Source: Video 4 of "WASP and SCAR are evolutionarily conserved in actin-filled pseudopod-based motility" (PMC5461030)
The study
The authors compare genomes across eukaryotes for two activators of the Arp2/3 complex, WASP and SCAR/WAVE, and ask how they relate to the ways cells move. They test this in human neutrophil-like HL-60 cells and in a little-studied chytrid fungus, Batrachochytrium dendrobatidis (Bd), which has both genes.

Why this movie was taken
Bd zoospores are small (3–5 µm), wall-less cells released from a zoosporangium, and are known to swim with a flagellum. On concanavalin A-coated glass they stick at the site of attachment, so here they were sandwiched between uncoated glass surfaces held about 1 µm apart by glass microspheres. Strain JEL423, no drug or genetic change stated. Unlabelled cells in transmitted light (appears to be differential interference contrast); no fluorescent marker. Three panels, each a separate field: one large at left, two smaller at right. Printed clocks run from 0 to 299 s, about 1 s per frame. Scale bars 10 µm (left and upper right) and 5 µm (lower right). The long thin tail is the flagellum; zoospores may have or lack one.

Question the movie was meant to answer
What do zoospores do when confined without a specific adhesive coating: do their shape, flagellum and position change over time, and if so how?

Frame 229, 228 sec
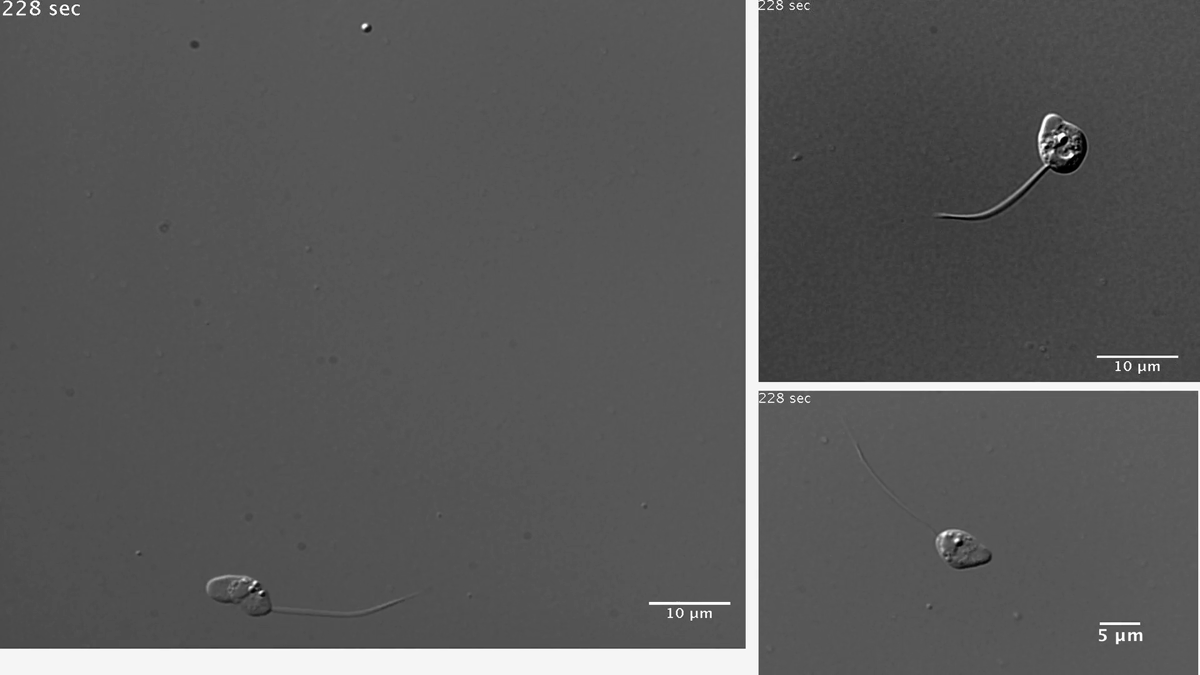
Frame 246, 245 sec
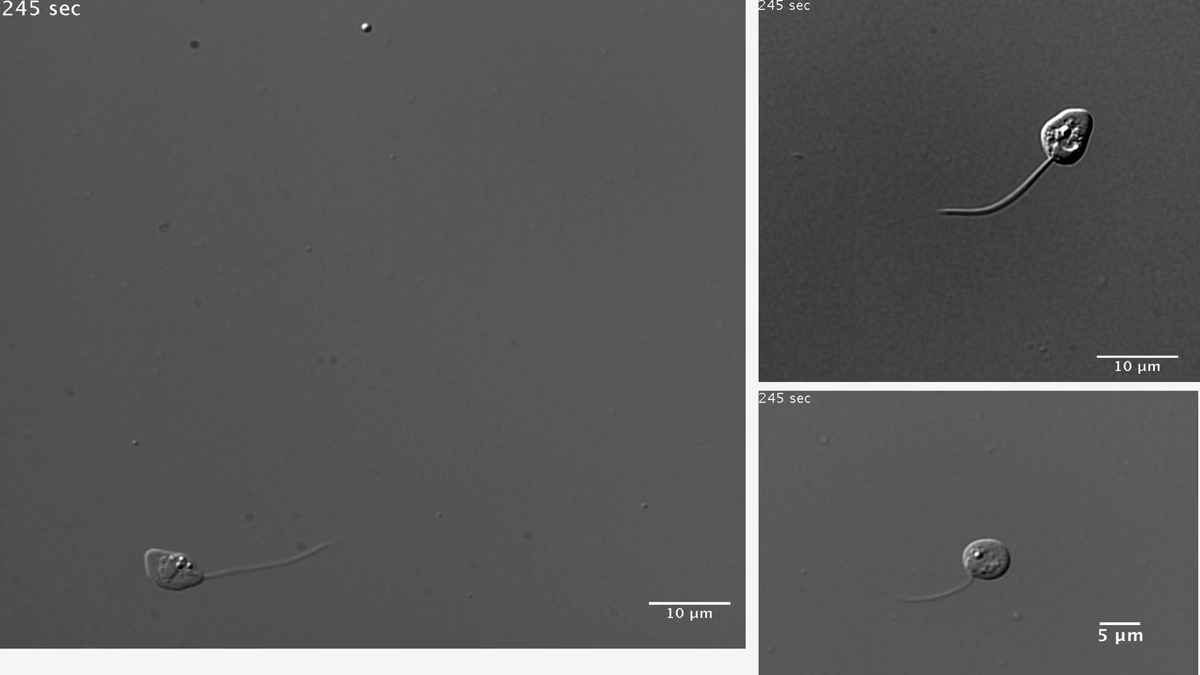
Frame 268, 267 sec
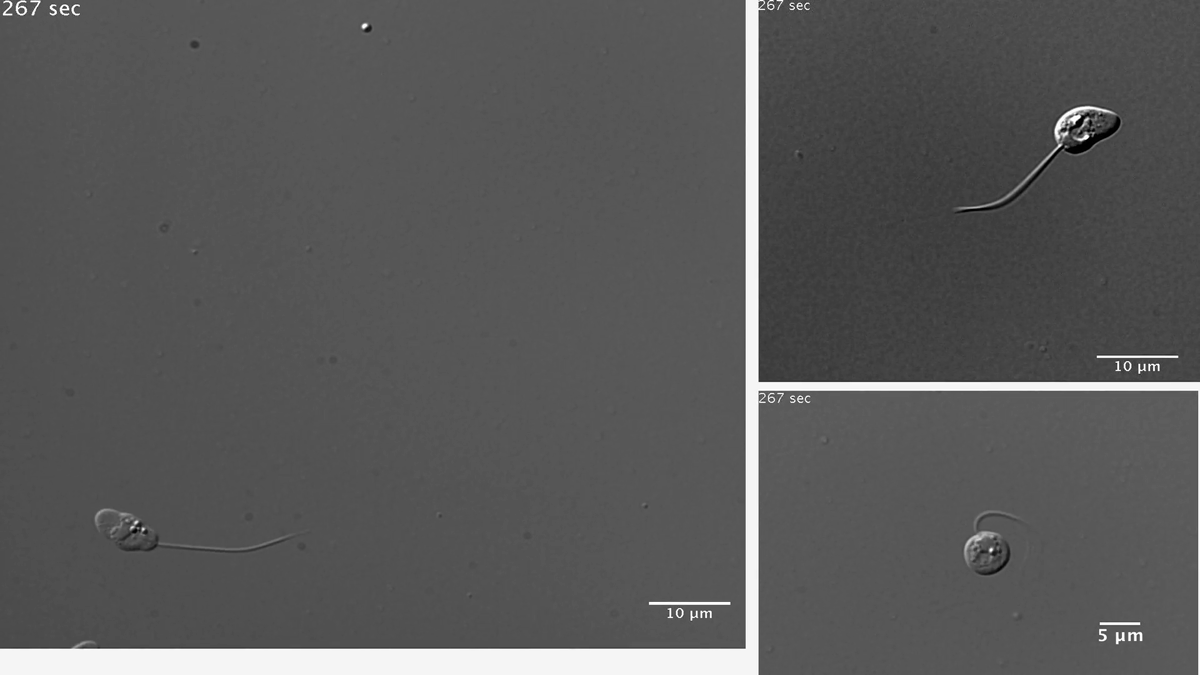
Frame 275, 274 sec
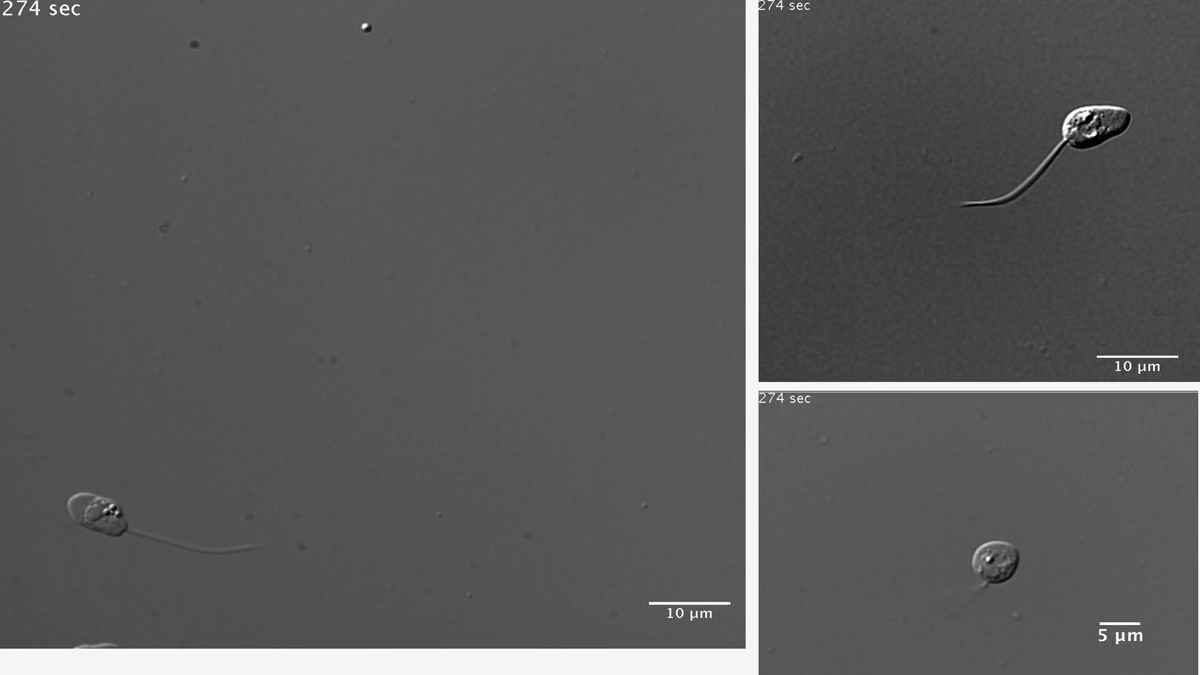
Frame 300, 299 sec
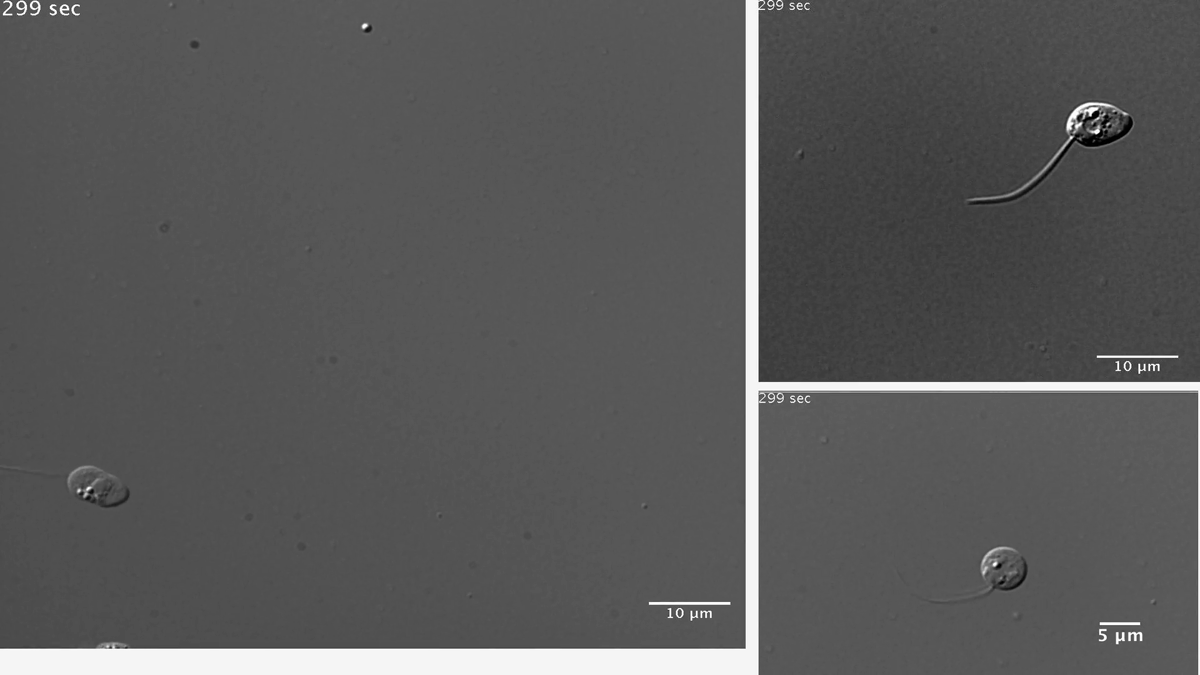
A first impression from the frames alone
A brief lobe brakes the spin, and full spinning resumes when the lobe is absorbed. Seen in frames: the disc becomes oblong from about 279 s with a lobe opposite the flagellum, and lobe, granule and flagellum keep turning together at a reduced rate. The cell is a disc again by about 292 s and spins through nearly another turn. Inference: a protrusion adds friction or adhesion that resists flagellar torque, so the flagellum acts as a rough probe of how strongly the cell grips uncoated glass. Simple geometry is an alternative, since an oblong body has more rotational drag in a thin gap, and a pause in the beat is another. This graded slowing gives closer evidence on cause than the slow mode switch.

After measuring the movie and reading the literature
A small lobe coincides with stalled spinning
In one event in one cell, a chytrid zoospore spinning between two glass sheets slowed to about a third of its speed for eleven seconds while it bulged out a lobe and then spun again, but nothing seen shows that the lobe itself was the brake.

What cannot be tested here comes first: contact with the glass and beat frequency are not measurable in a 1 Hz DIC movie. The lobe-as-anchor idea could be tested in part, and the result went against it.

One Bd zoospore, in one of three panels, alternates between lobed crawling, with a fixed heading, and turning on the spot as a round disc at about 70 degrees per second, with its flagellum beating. Near the end of the second spinning spell it pushes out a lobe opposite the flagellum. Two body marks agree that its rate falls from 73 to 22 degrees per second in frames 281-292, and returns to 65 afterwards. No 11-second window in full spin was below 59. So the observation is real, as 1 event in 1 cell. It is not graded: slow and fast steps alternate, and the slowing begins 2-3 s after the lobe appears. Step-to-step variation is no larger than in ordinary spin.

Lobes and fast turning rarely coexist in this cell: from frame 94, 1 of 65 elongated steps was fast, against 76 of 104 near-round ones. But 28 of 104 near-round steps were not fast, including a stop at 148-158 with the flagellum beating and a slow disc at 95-100. A lobe is therefore not needed for a stall, and oblong drag alone is too weak by an idealised estimate.

If the lobe tip held the glass, the cell should swing about it. In 4 of 4 larger turns during the lobe, the centre of rotation lay near the centroid, slightly toward the flagellum; the method recovered imposed pivots in all synthetic checks. Grip that releases before each turn, or friction spread over the body, remains possible. Meanwhile the flagellum's sideways bend weakens: median -31 degrees in spin, -18 in the lobe (5 frames), -9 in the near-round stop, 0 in crawling. Tethered sperm turn at a rate set by beat asymmetry, though mean curvature is a poor guide to it there (PMC5680276). Elongation and bend each keep an association with rate when the other is held fixed.

I therefore favour a brief joint return toward the crawling state, cause unproven. Calling the flagellum a probe of adhesion is not supported, since its torque is probably not constant.

The paper reports cells switching between crawling and flagellar motility and measures crawling only (Fig. 7). What is left as new is one short, measured stall, not found in a limited open-access search. High-speed imaging with interference reflection on many cells would decide.

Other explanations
1. Lobe grips the glass as main brake (first reader's favoured idea), 12%. For: drag estimate too small; at frames 148-149 the tail keeps its spin-type bend (-29, -30 deg) while turning has almost ceased, so torque may be resisted, but that is 2 frames, with no long lobe. Against: pivot not at the lobe in 4 of 4 steps; stall without a long lobe; full-speed turning 2-3 s after the lobe appears; stop-and-go no more variable than normal spin. 
2. Less one-sided beat, less torque, 20% alone. For: tail direction relative to base, median -31 deg in spin (n=42 frames), -18 in lobe (n=5), -9 in the near-round stop (n=10), 0 in crawling (n=78); p about 4e-5 for spin vs stop plus lobe, frames not independent. Tethered human sperm turn at a rate set by beat asymmetry, although there mean curvature itself correlated only weakly with rate (R=0.13), which weakens this proxy. Against: partial rank correlation of rate with AR stays -0.45 at fixed bend (bend -0.36 at fixed AR); the bend could partly follow from turning. 
3. Beat pause, 4%. Against: doubled or smeared tail at 282-284 and faint tail in the lobe core (contrast 3.6 at 283-287 against 27.7 for the sharp tail in the first crawl). Faintness could also be defocus; frequency is unread. 
4. Shape drag alone, 4%. Against: estimate above; stalls while near-round. For: rank correlation of AR and rate -0.67 from frame 94; it may take 10-35% off the speed. 
5. Tracking artefact: rejected, two marks agree.

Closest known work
Nearest: PMC5461030 (source, opened): same cells; reports crawling/flagellar switching. What is left as new is only the measured short lobe-linked stall within a spin, in one event. 
PMC5680276 (opened, passages): head-tethered human sperm rotate at 0-0.5 Hz, rate set by beat asymmetry; same flagellar torque on a held cell, no pseudopod. 
PMC7895527 (opened, passages): confined choanoflagellates put out protrusions and mostly retract the flagellum; no spin or stall. 
PMC7213984 (opened, passages): Spizellomyces zoospores swim and crawl with actin; no lobe-linked rotation in the passages read. 
PMC7725310 (opened, passages): pseudopod start/stop kinetics in Bd (138 pseudopods); no rotation. 
PMC12818911 (opened, passages): Bd contractile vacuoles; not motility. 
PMC3212573 (abstract only): pseudopods adhere during Dictyostelium walking.

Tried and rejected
First segmentation cropped the panel top and misread the flagellar base in the first spin; a check gave no output; replaced in a check. Shape drag, beat pause, tracking artefact and chance slow window tested. Flagellar bend tested as a confound: found and not excluded. Pivot test for an anchored lobe came out against it; its first positive control failed because the clock and scale bar entered the rotated image, the repaired control passed. My earlier argument that jerky steps indicate catch-and-release is withdrawn. Videos 3 and 5 held no proper test case.

